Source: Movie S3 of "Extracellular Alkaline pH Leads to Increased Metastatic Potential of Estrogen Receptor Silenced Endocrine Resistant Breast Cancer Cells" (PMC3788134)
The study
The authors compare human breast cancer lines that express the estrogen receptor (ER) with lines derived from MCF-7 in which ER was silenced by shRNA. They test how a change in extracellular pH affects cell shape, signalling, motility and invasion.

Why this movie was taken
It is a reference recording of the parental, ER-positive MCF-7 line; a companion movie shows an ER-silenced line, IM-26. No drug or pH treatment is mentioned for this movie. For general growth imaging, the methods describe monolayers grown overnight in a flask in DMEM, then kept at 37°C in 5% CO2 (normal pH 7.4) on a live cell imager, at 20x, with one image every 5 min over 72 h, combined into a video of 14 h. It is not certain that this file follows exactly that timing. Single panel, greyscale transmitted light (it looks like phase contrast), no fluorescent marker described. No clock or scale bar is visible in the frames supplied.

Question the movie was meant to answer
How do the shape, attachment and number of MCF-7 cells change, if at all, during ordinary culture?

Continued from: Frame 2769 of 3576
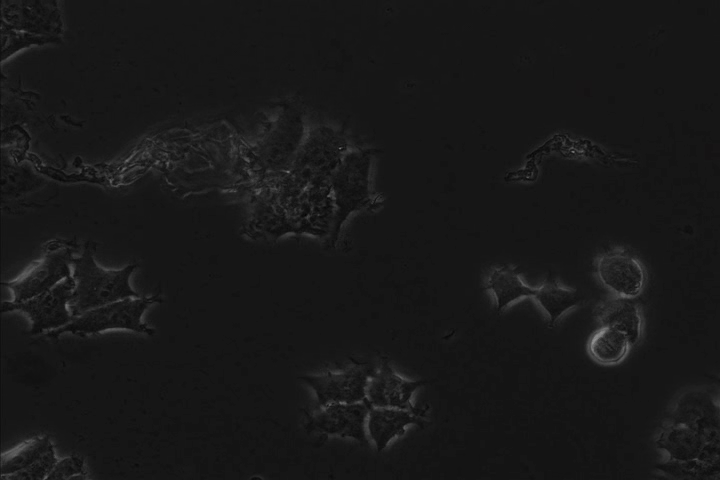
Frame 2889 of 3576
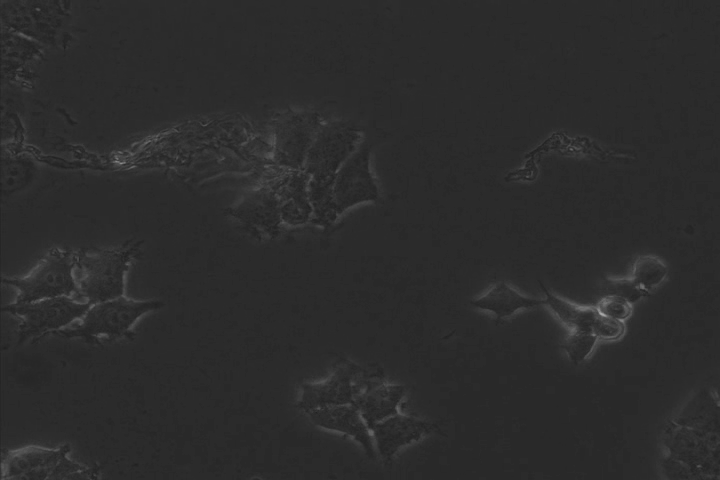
The three remaining cells of the right-hand MCF-7 family all divide, bringing two original cells to eight through two rounds of division. The middle cell now rounds too, and the upper cell's doming proves to be mitotic entry, not simple retraction. All three hold as smooth spheres; the upper and lower ones then cleave, followed closely by the middle one. Their near-synchrony revises the earlier impression of drifting timing: one relative ran ahead, while three stayed closely matched, probably through inherited cell-cycle state.

The earlier daughters still meet at a narrow point. One elongates until it touches the lower mitotic sphere, whose daughters flatten beside it, so an interphase neighbour's protrusion helps regather the cluster while the dividing cells are rounded. The middle daughters remain compact; one upper daughter flattens ahead of its domed sister.

Elsewhere, no clear division occurs. The lower island opens a deep notch in its upper margin, then largely closes it, and the leftmost group keeps its crossing seams around a small central gap.

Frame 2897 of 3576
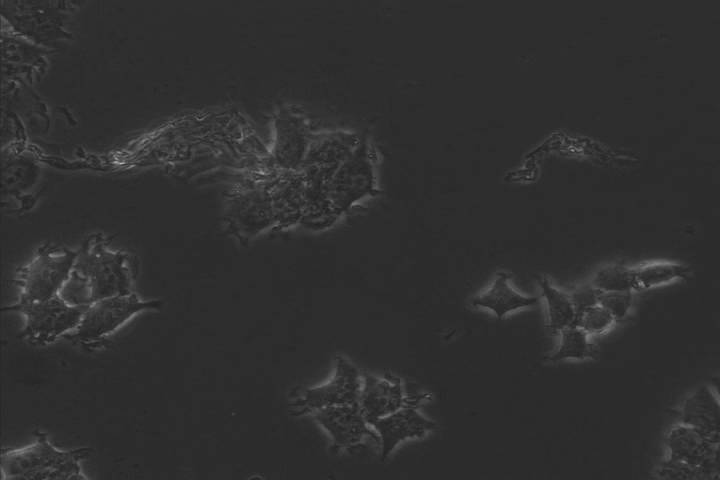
The right-hand MCF-7 daughters move from division into respreading, rebuilding a connected cluster. The middle sisters are still two bright spheres early in the interval, then flatten into the group, one keeping a slight dome. The domed upper daughter first lengthens while still thick, then extends outward as a spindle, with its inner end against its sister. Renewed substrate adhesion and actin-driven spreading probably flatten these cells, while junctions between sisters keep them together. The diamond-shaped relative still reaches the cluster only at a narrow tip.

In the leftmost group, the small central gap abruptly widens into a rounded opening and then persists, with a short protrusion reaching in from its upper edge. The outer seams hold, so the junctions probably peeled from the point where the cells meet, where actomyosin pull can concentrate.

The central island fills out its concave right edge as a notch opens along its top, and the lower island keeps four compartments. Sharper focus exaggerates the new marginal spikes. No new mitotic rounding is seen.

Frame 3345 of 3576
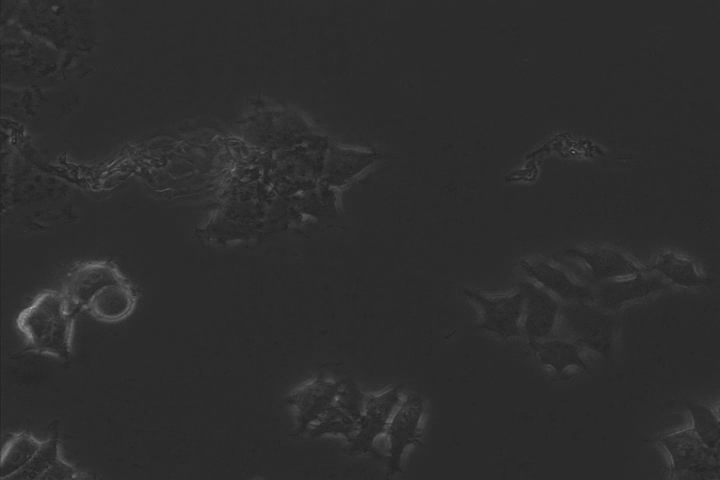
The MCF-7 islands enter another round of proliferation while still holding together. In the central island, two cells at the free margin round up together, one from a broad dome, until both are spheres. The right one pinches in two first; the upper one follows about four recorded images later, also splitting into two small touching spheres. Both sets of daughters flatten back into the sheet, so two cells become four without leaving their neighbours.

The leftmost group first closes its central gap, then opens and reseals a deep notch between its upper cells. One cell then becomes a sphere against a spread neighbour and cleaves into two lobes, which start to flatten. Across a narrow link, a second cell rounds into a smooth sphere beside a domed partner. Its mitosis is therefore staggered behind the first, and has not yet reached a furrow. Mitotic rounding probably leaves only that link between the halves.

The right-hand family spreads into long cells with shifting gaps, then a broader, flatter cluster that the diamond-shaped relative has rejoined. The lower island opens slits between its right-hand cells without visible rounding. Final blur weakens seams there.

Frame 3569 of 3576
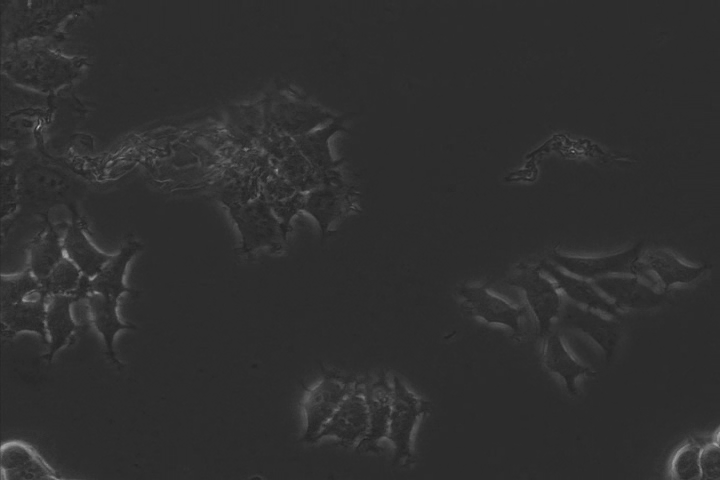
All four cells of the leftmost MCF-7 group have now divided, and the group becomes a cohesive sheet of roughly eight. The outer sphere pinches into two small cells, its domed partner rounds fully and splits soon after, and the last cell, in the other half, bulges out and cleaves while the earlier daughters are already flattening. The four divisions are spread over about seventeen recorded images, so these relatives run close together but not in unison. All soon respread with many shared seams, the narrow link now broad contact. New substrate adhesions and cadherin junctions probably rebuild the sheet together. Its margin then bows into arcs between pointed corners as arms extend toward the left-edge cells, perhaps touching them.

A central-island cell rounds amid flat neighbours, furrows into two lobes, and its daughters flatten back in. The lower island aligns its cells along nearly parallel seams, while the right-hand family stays elongated, with changing gaps and no clear mitosis. Haloed bodies at both lower corners may be dividing. Across the movie, proliferation enlarges attached islands with repeated shape change but little dispersal.

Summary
MCF-7 cells grow here as attached epithelial islands: cells round up, divide, respread and usually stay near their sisters. Times are frame numbers because no clock is visible. At frame 1, six cells or small clusters sit on mostly bare substrate. The lone central cell divides near frame 343, and its daughters contact the group above by 737. The rightmost pair parts and rejoins (577–753), divides to four cells (871–883) and then eight (2649–2887). The upper cell divides near 1453, both leftmost cells near 1525 and 1621, and both lower cells near 1969 and 2107. A central-island cell probably divides before 2245, and three more near 3157, 3187 and 3463. All four leftmost cells divide between 3331 and 3457. Between divisions, edges bow inward and spikes extend, while contacts peel open and often reseal. Actomyosin tension working against cadherin junctions and substrate adhesions probably drives this, though none of these molecules is labelled. Islands enlarge with little dispersal.

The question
The movie answers this clearly for shape and growth, but only partly for attachment. Number rises: the right-hand pair becomes eight cells, the leftmost pair roughly eight (3569), and the lower pair four. Exact totals are uncertain because some seams are unclear and groups cross the field edge. Shape changes reversibly, between spread polygons, spindles and mitotic spheres (2601). Cells remain on the substrate, with no clear lasting detachment or death. Cell-cell contact is retained overall but labile (753, 2601); the right-hand family is loosest. Adhesion strength is not measured. One untreated field cannot show how ER loss or pH alters this behaviour, although cells in the IM-26 companion movie look more scattered and spindle-shaped.

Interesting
First, relatives keep related cell-cycle timing. The right-hand pair cleaves within about 12 frames; later three of its four daughters do so within 24, after one runs about 215 ahead. The four leftmost relatives divide within about 130 frames and the lower pair within 140, all short beside a cycle of 1,700–2,010 frames. This could mean inherited cell-cycle state. Confidence is moderate, because the founding pairs were not seen being born; track many lineages with a FUCCI reporter and compare unrelated neighbours.

Second, the file holds each recorded image for about 7.5 frames, so it contains about 477 images, or 40 h at the stated 5 min per image. Cycles are then 19–22 h, and rounding to cleavage about 40–80 min. In other work, untreated MCF-7 cells starting in G1 were expected to divide 16–20 h later (PMC2747574), which fits. A 72 h span would give 34–41 h cycles and cannot be excluded; 14 h would give an implausible 7 h. Check acquisition timestamps.

Third, junctions peel and reseal, and looseness varies between islands in one dish: the right-hand family loosens while the lower group stays compact. This could reflect a changing balance between contractility and adhesion. Confidence is high for the behaviour, low for the cause. Image E-cadherin and myosin live, inhibit ROCK, and compare IM-26 quantitatively.

